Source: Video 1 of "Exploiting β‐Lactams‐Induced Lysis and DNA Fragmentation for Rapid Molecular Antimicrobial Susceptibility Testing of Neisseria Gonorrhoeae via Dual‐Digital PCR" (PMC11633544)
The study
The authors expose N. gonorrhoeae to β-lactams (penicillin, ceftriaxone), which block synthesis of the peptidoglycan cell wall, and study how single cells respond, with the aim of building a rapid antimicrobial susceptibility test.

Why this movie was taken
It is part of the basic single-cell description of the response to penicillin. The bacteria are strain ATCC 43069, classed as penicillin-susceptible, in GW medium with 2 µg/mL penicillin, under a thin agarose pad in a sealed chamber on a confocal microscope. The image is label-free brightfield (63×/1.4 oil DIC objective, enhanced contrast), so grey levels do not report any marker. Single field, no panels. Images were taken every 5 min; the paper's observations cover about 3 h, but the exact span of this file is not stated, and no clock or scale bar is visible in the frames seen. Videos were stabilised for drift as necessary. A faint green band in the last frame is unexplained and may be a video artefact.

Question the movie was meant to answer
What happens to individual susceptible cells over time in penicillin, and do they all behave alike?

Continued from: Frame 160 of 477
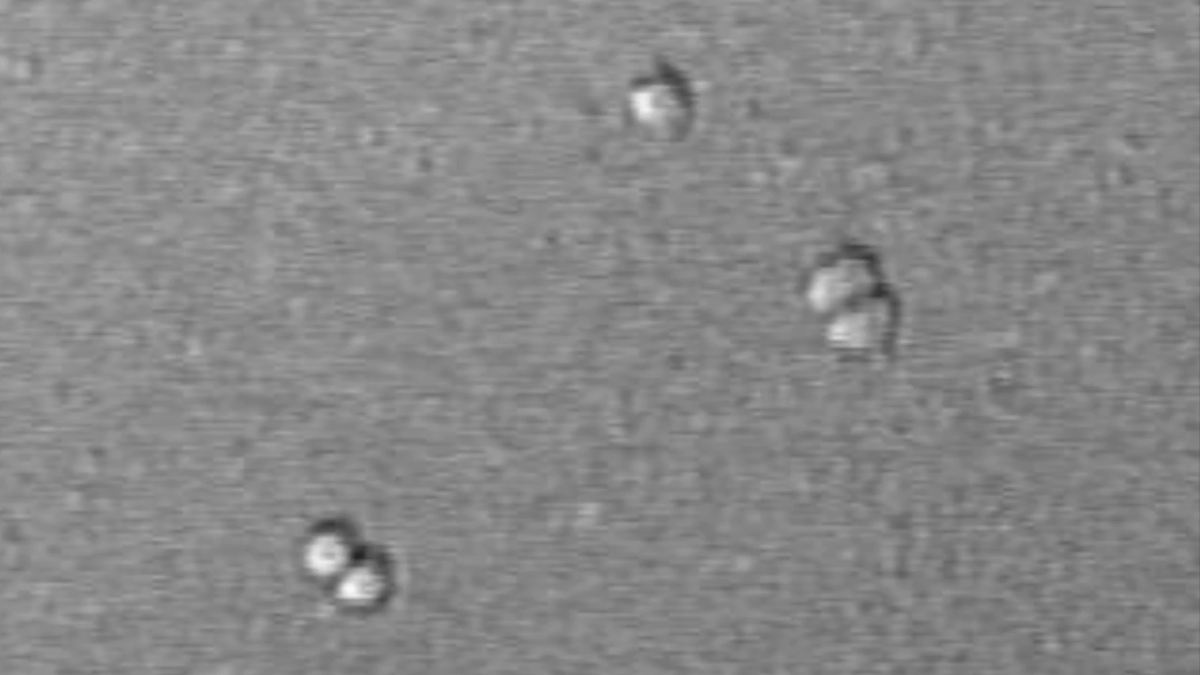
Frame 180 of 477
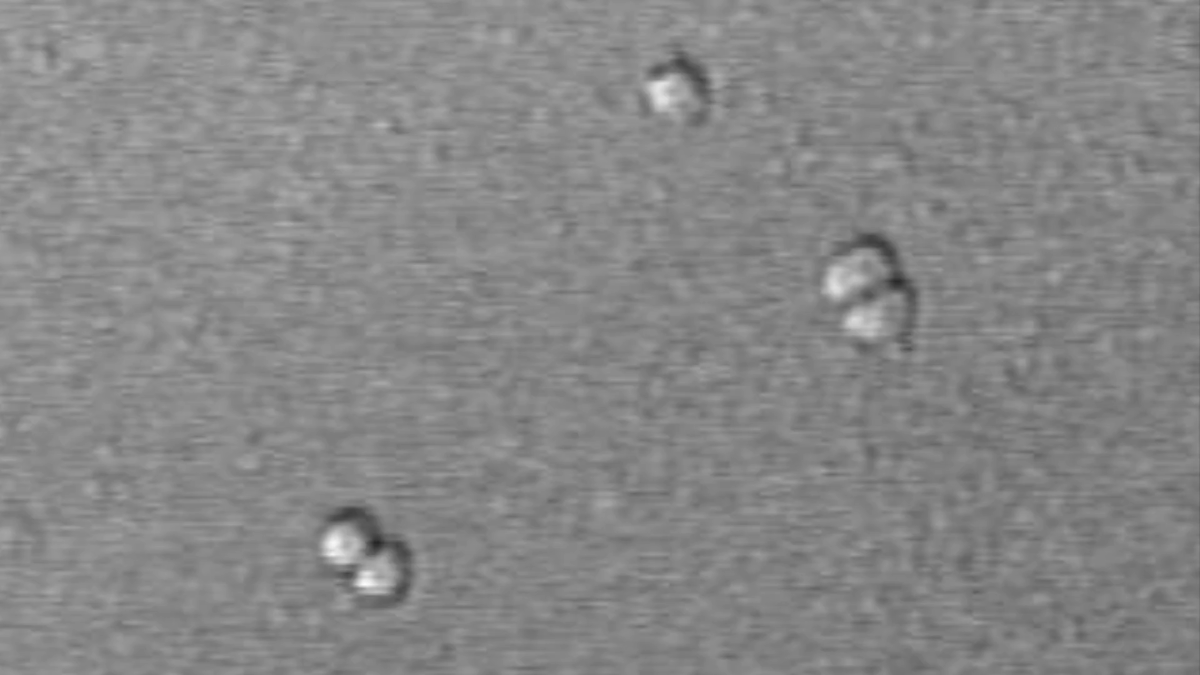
The gonococci still hold turgor and cytoplasm, and none has lysed, divided or parted. The larger pair lost its septal line for one acquisition and then showed it again as a continuous boundary between two well-filled daughters. The small pair softened and recovered in step, so this is focus again; a septum cut by hydrolases would not be rebuilt within minutes while penicillin blocks cross-linking. The daughters' spacing is unchanged, so the sharper groove does not mean that they are separating.

In the softer image the lower daughter's free end carried a bright spur inside its rim, but the sharper image shows that end rounded, so a yielding wall there is not established.

Eighteen acquisitions, or about 70 to 90 min, have passed, and the single coccus still shows no septum or clear enlargement. In the authors' companion movies, untreated cells of this strain and resistant cells in the same drug have divided by now, so stalled septal synthesis, with old wall carrying the load, is the more probable reading than lag. The treated cells have not clearly diverged from one another.

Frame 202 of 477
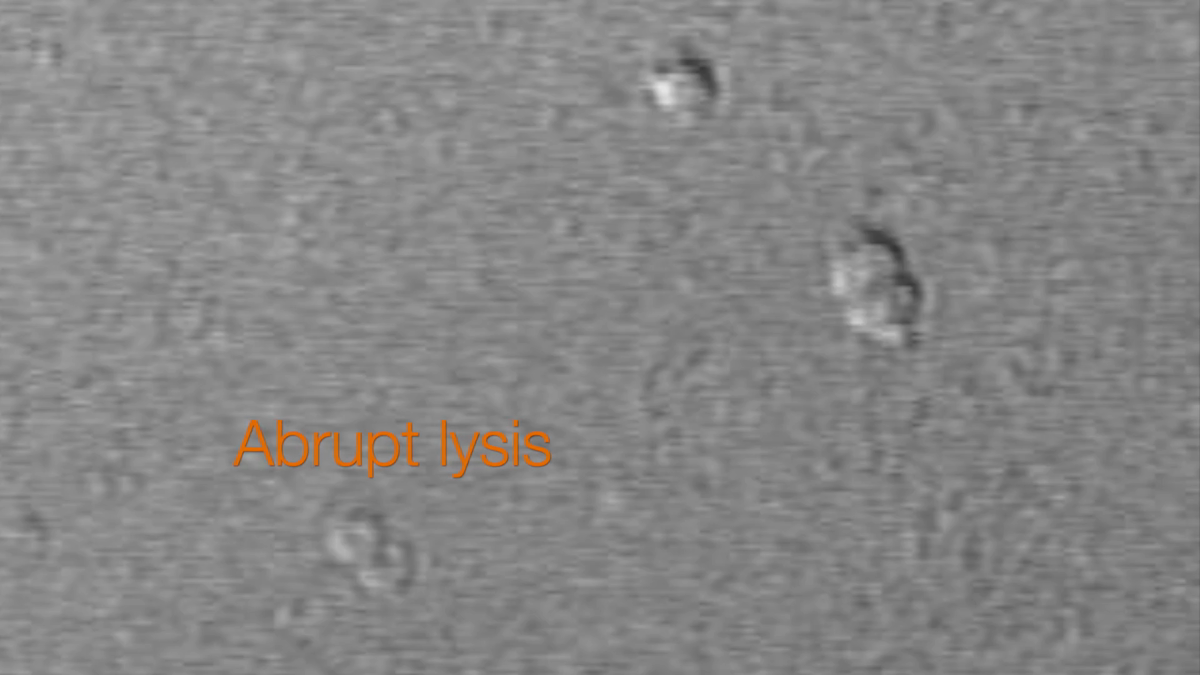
The small pair has lysed, the first clear divergence among these gonococci. Both daughters lost their refractile cytoplasm within a single acquisition step, about 75 to 100 min into the series, leaving a faint two-lobed ghost. The single coccus keeps strong contrast, so focus cannot explain this, and the authors' caption names it abrupt lysis. Penicillin had probably left cut cross-links unreplaced until turgor tore the envelope and the contents escaped, while enough envelope remained to hold the pair's shape. In the image just before, the notch had filled in on one side. A similarly soft image two acquisitions earlier kept its notch, which favours a brief swelling at the septum. Gonococci also autolyse without drug, and the authors' untreated movie shows such a cell, so the drug's part in this single event is inferred.

Joint loss suggests one breach at the shared septum or still-connected cytoplasm, but two separate failures within minutes are possible. I had suggested that the larger pair might fail first; the neater small pair did, so looking mottled was a poor predictor.

The larger pair has lost its septal line again and is more mottled, but it keeps its bulk. Its lower daughter's free end has tapered and now carries a bright bead at its corner, possibly an early bleb.

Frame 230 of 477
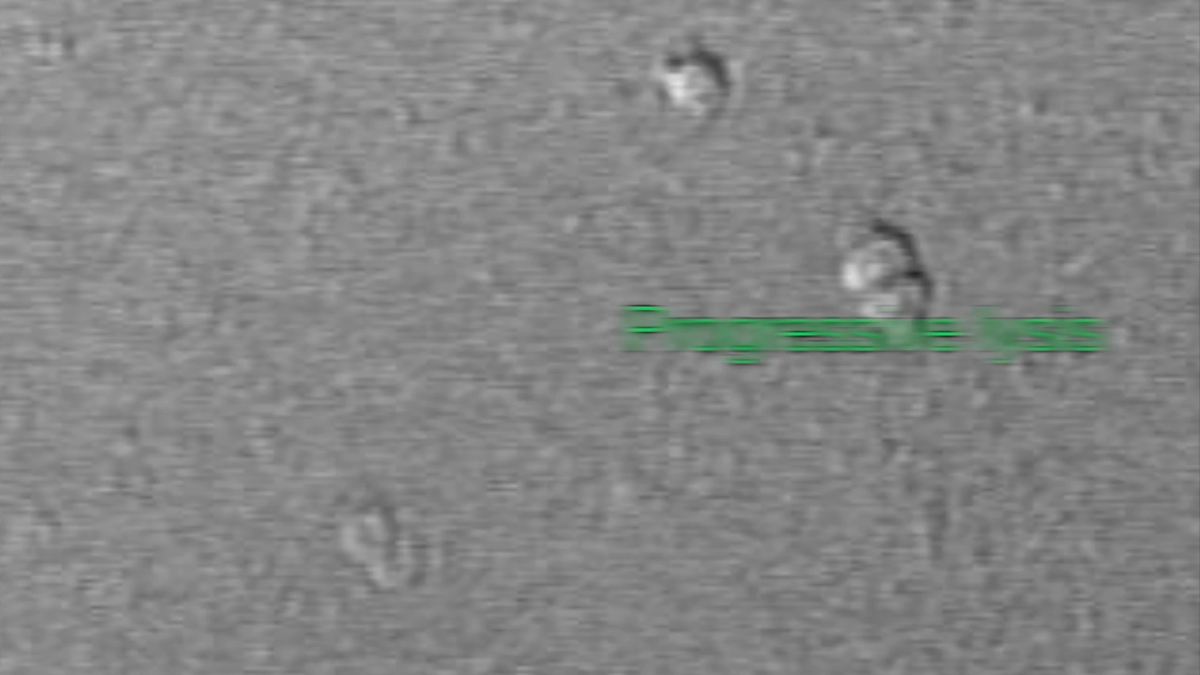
The small pair's lysis is final: its ghost has stayed pale and two-lobed through the later acquisitions, its outline now less distinct, and no refractile cytoplasm has returned. Some envelope, probably outer membrane with remnants of wall, still holds the outline after the contents escaped.

The larger pair is still full, with its septum sharp between two bright daughters, then faded, then visible again, but both free ends now look altered. The lower daughter carried a distinct bright bead at its free corner even in the sharp image, so focus did not create it, and it is probably a small bleb. At the upper daughter's free end, a faint pale lobe has begun to show beyond the bright cytoplasm, and this end lies roughly a fifth farther from the septum than at the start. Either could be wall beginning to yield to turgor. The incoming caption, which reads "Progressive lysis", then covers the lower free end. It sits on this pair, so the authors probably mean that it will lose its contents in stages rather than at once; no such loss has happened yet.

The single coccus remains bright but is becoming angular on one side. The same penicillin has produced one lysed unit and two that still hold cytoplasm.

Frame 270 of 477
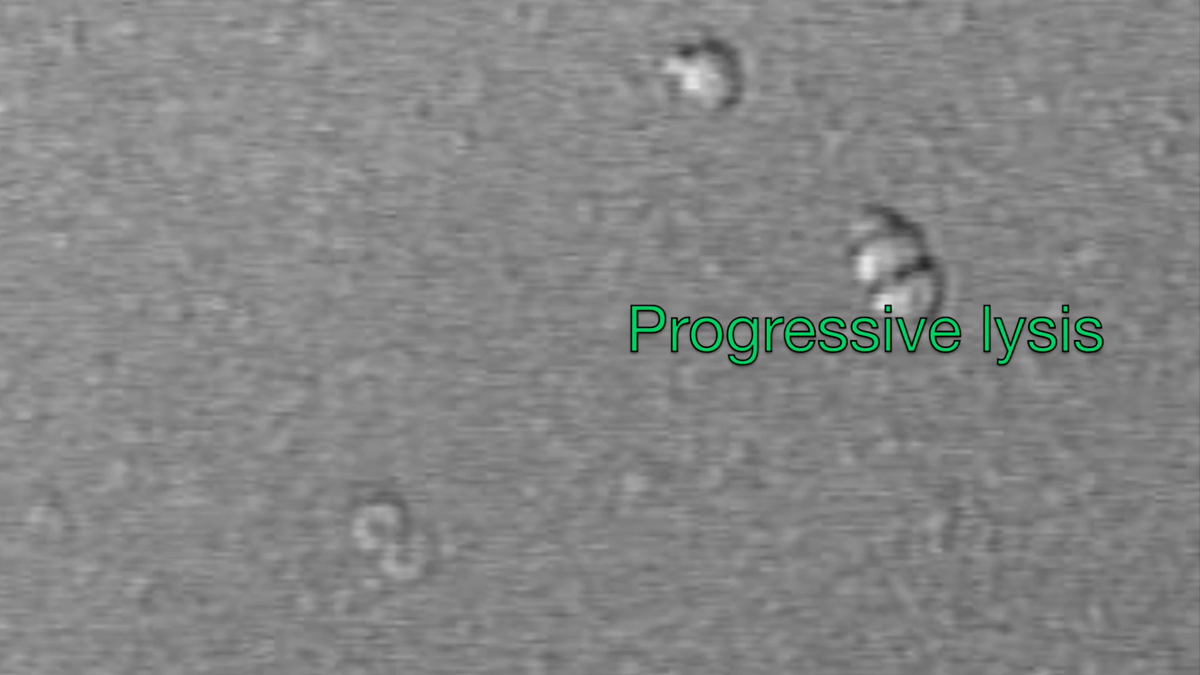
The larger pair's upper daughter is now clearly yielding or leaking at its free end. The pale lobe that had begun there has become a dull cap between the bright cytoplasm and the dark outer rim, away from the septum. This end now lies about 25 to 30% farther from the septum than at the start, and the cap survives the focus swings that still blur the septal line. It could be a low-density bulge pushed through weakened wall, or cytoplasm drawing back from the envelope after a slow leak. The outward creep of the rim favours the bulge. Either would suit the authors' "Progressive lysis", but most of the pair stays refractile, so bulk loss has not happened. The caption still hides the lower free end, so the fate of the bead there is unknown.

The single coccus stays bright but now repeatedly shows a small knob where its outline had become angular, perhaps an early bleb. The ghost of the lysed small pair now shows two distinct rings, so its earlier fading outline was focus: each daughter's envelope shell persists, without visible collapse.

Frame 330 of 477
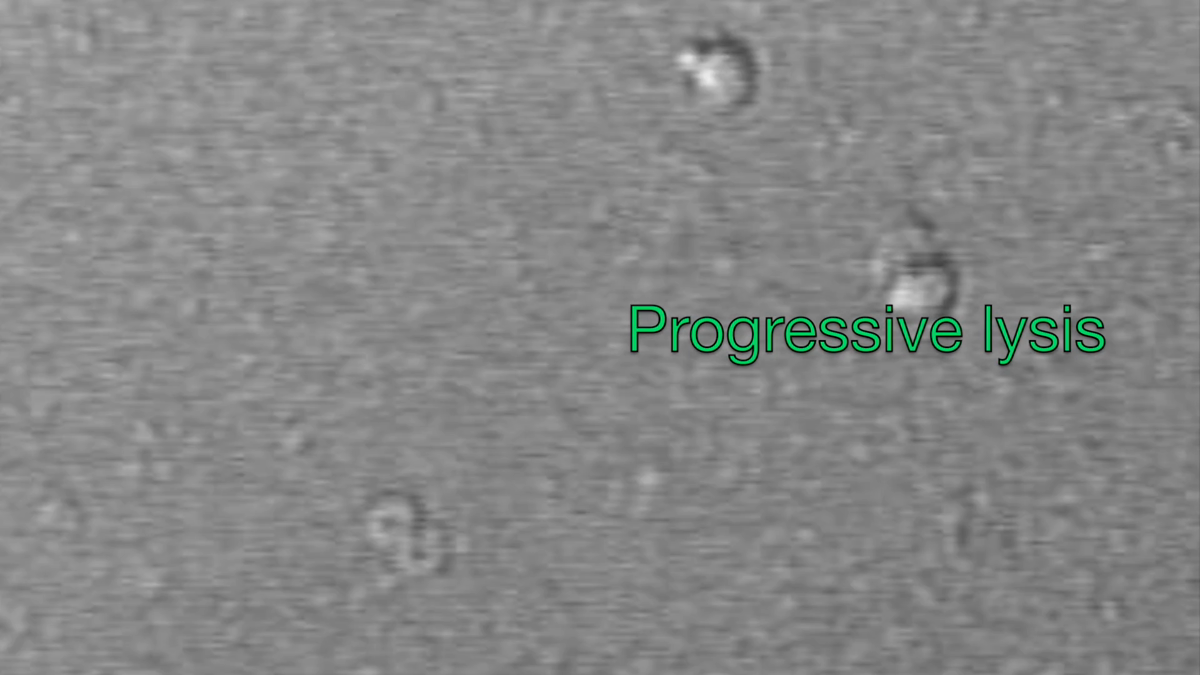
The larger pair is lysing one daughter at a time. Its upper daughter lost its refractile cytoplasm over about two acquisition steps: the dull cap at the free end first lengthened while the bright cytoplasm shrank toward the septum, then the rest faded, leaving a pale shell with a dark remnant at its tip. The lower daughter has stayed bright above the caption through several later images, with a dark boundary at the septum, so focus cannot explain the loss.

The septum had probably already sealed the two cytoplasms apart, so one breach emptied only one cell. This corrects my guess that "progressive" meant a slow, staged leak from the whole pair. The lengthening cap favours a bulge through weakened wall, away from the septum where I expected first failure, although leakage with cytoplasmic retraction remains possible.

The single coccus stays full, but its side knob is now persistent and bead-like, probably a real bleb where its envelope is yielding.

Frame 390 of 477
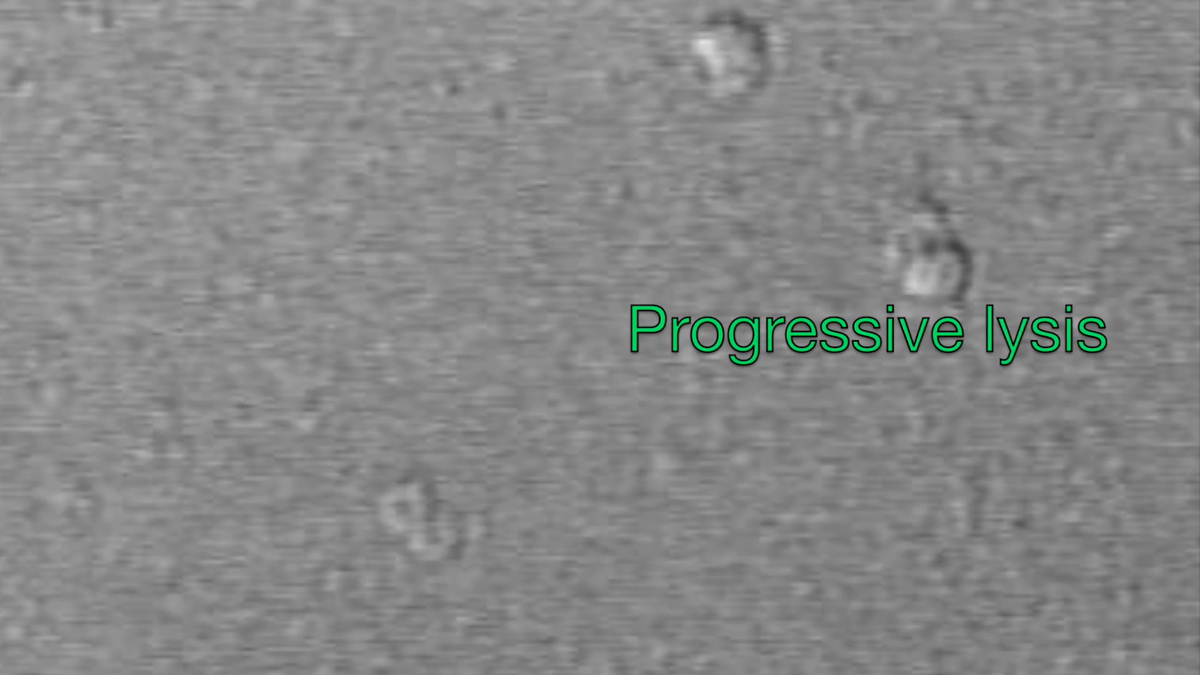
The larger pair's lower daughter still holds its cytoplasm while its lysed sister remains attached as a pale shell with the dark remnant at its tip. It has now outlived the sister by nine acquisitions, about 35 to 45 min. That strengthens the case for a sealed septum: a shared cytoplasm would probably have drained through the same breach. The survivor's brightness dips and recovers, as focus would make it do, so a slow leak is not shown. Drift has carried most of it clear of the caption, and its exposed outline is rounded. The bead seen at its free corner earlier is no longer evident, so it may have been shed or reabsorbed.

The single coccus kept its bead-like knob through most of the interval, but in the latest image the knob merges into a broader outline and the bright cytoplasm is confined to that side, leaving the other half dull. Its weakened envelope may be yielding, with turgor spreading the bleb or cytoplasm starting to escape. The other cells are slightly softer too, so one image cannot exclude focus. The small pair's ghost persists.

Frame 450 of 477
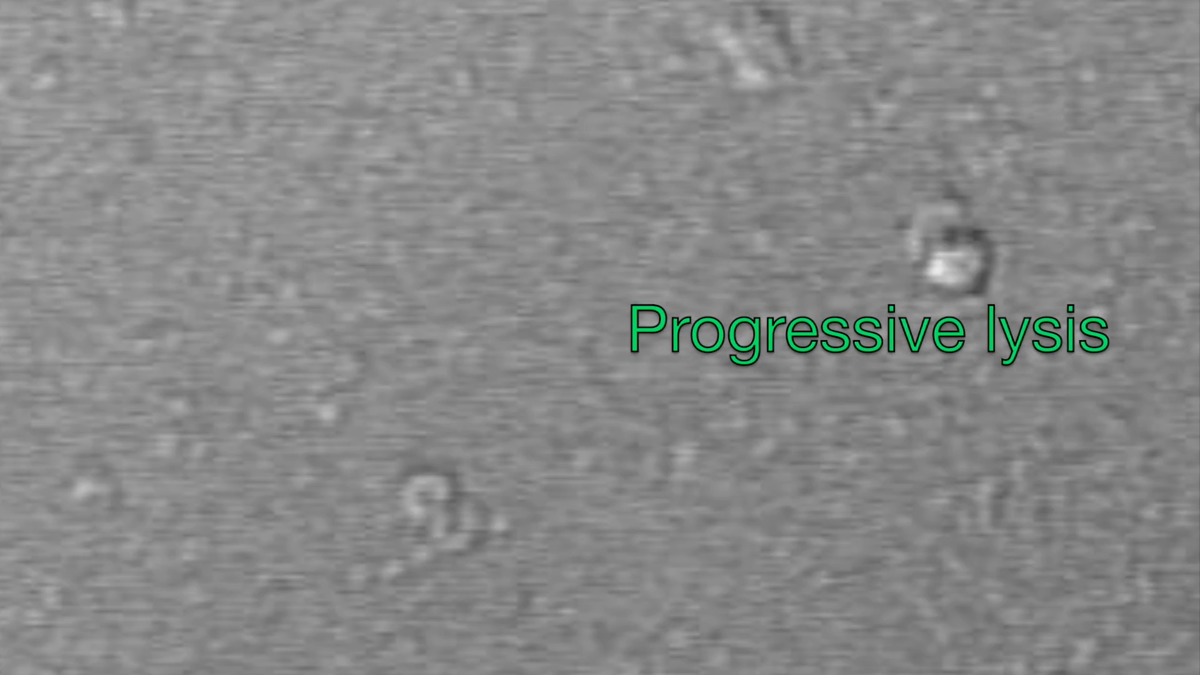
The single coccus has now lost most of its cytoplasm, so a cell from each of the three original units has lysed. Its refractile half faded within about one acquisition step of the last note, leaving a pale shell that never refilled. The larger pair's lower daughter stayed bright throughout and is sharp in the latest image, which rules out the focus explanation I left open. Because a side knob persisted for many acquisitions and then merged into a broader outline just before the loss, turgor probably pushed a bleb through locally weakened wall until the membrane gave way. The shell keeps a faint dark rim on one side and a bright streak, thickened at one end, on the other, perhaps retained cytoplasm or folded envelope.

The surviving daughter has cleared the caption and is compact and round, with no bulge or bead. It has outlived its attached sister by about 55 to 75 min, so even sisters sharing drug exposure and a last division fail at different times. Its own early bead was not followed by lysis, so such blebs do not always lead to rupture within this time. Local differences in wall cutting or remaining cross-links are a likely cause, but untested here. Both older ghosts persist, so their envelope remnants outlast the cytoplasm.

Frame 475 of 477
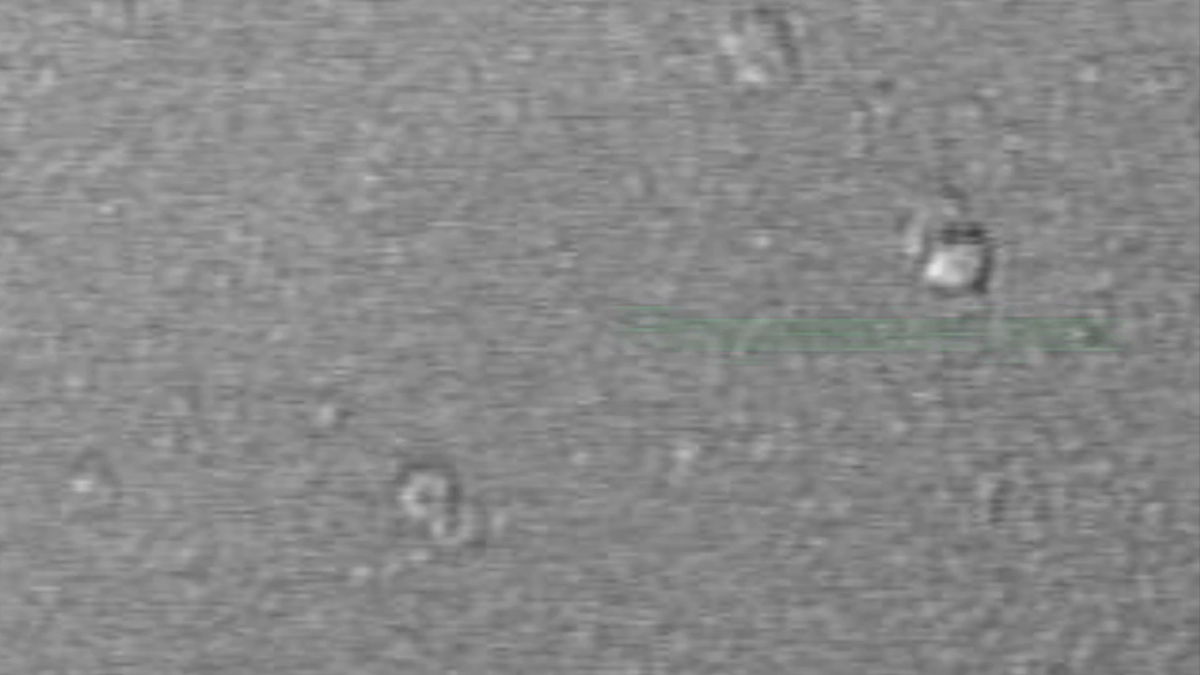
The last unlysed gonococcus still holds its cytoplasm as the series closes: the larger pair's lower daughter stays compact and bright, with a dark boundary against its lysed sister's pale shell. Retained refractility shows an envelope that still seals, not viability. This cell has neither clearly grown nor divided, whereas untreated cells of this strain and resistant cells in the same drug build clusters within 3 h in the authors' companion movies. Penicillin has therefore probably stalled it, and whether it would lyse later is unknown.

No further cell failed. The single coccus's shell stays pale, with two bright patches along one edge, so some material remains attached to the envelope. The small pair's two-lobed ghost also persists.

Four of the five cells have therefore lysed, but differently: two sisters together and abruptly, one sister alone behind a lengthening cap, and the coccus after a persistent bleb. That fits the same drug imbalance meeting different local wall strength, septal closure and cutting activity. An untreated cell of this strain also autolysed in the authors' companion movie, so five cells cannot separate these causes or show that every lysis was due to the drug.

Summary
Gonococci resist turgor with a thin peptidoglycan wall, which PBPs must rebuild as hydrolases cut it. In other work, penicillin acylates PBPs while cutting can continue, so the wall weakens until turgor breaks the envelope. This movie shows only the outcome, as shape change and loss of refractile cytoplasm. It holds 48 acquisitions: 3 h by its caption, nearly 4 h at the stated 5 min. Each time below gives both readings.

For about 70 to 90 min the single coccus and both pairs stayed intact, without clear growth or division. The larger pair's fading septum repeatedly recovered, so focus or tilt explains it. At about 75 to 100 min both daughters of the small pair emptied within one acquisition step, leaving a two-lobed ghost; the notch had filled in one image earlier. From about 85 to 110 min the larger pair's upper daughter formed a dull cap, its free end moved about a third farther from the septum, and it was a pale shell by about 115 to 150 min. The single coccus carried a side knob from about 90 to 115 min and emptied at about 150 to 200 min. The larger pair's lower daughter showed a transient bead but remained refractile to the end.

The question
Mostly answered. Susceptible cells tolerate penicillin for over an hour without dividing, then most lyse, and they do not behave alike. Four of five cells lysed, by different courses: abruptly and together (frames 190 to 200), progressively in one sister (frames 220 to 300), or after a persistent knob (frames 230 to 400). One cell was still refractile at frame 475. The variation exceeds the focus swings because neighbours stayed bright. In the authors' companion movies, untreated cells of this strain and a resistant isolate in the same drug make four-cell clusters within about 55 to 65 min, so the arrest is probably due to penicillin rather than lag. One untreated cell also autolysed, so a lysis alone does not prove drug action. With five cells, the movie cannot give frequencies, explain the variation, or show whether the last cell was viable.

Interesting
1. Sisters lysed together in one pair, but in the other the survivor outlived its sister by at least 65 to 85 min. Septal closure may decide whether one breach empties both. The timing difference is fairly certain, the cause a guess. Photobleaching cytoplasmic GFP in one daughter before lysis would test for a shared cytoplasm.

2. Visible deformation preceded two lyses away from the septum: a cap at a free end and a side knob. The abrupt pair may instead have swelled at its septum. The survivor's bead vanished without lysis, so blebbing is not a sure sign of rupture. I am moderately sure of the positions, less sure that these are bulges rather than retracting cytoplasm. Membrane dye, cytoplasmic GFP and a fluorescent D-amino acid would distinguish them; raising medium osmolarity should delay turgor-driven bulges.

3. The first ghost kept its outline for about 100 to 135 min after the contents escaped. Persistence is clear; what holds the shape is unknown. Outer membrane or residual sacculus could do so. Cryo-electron tomography, or adding lysozyme to labelled ghosts, could tell, with dead-cell DNA dye confirming permeability.

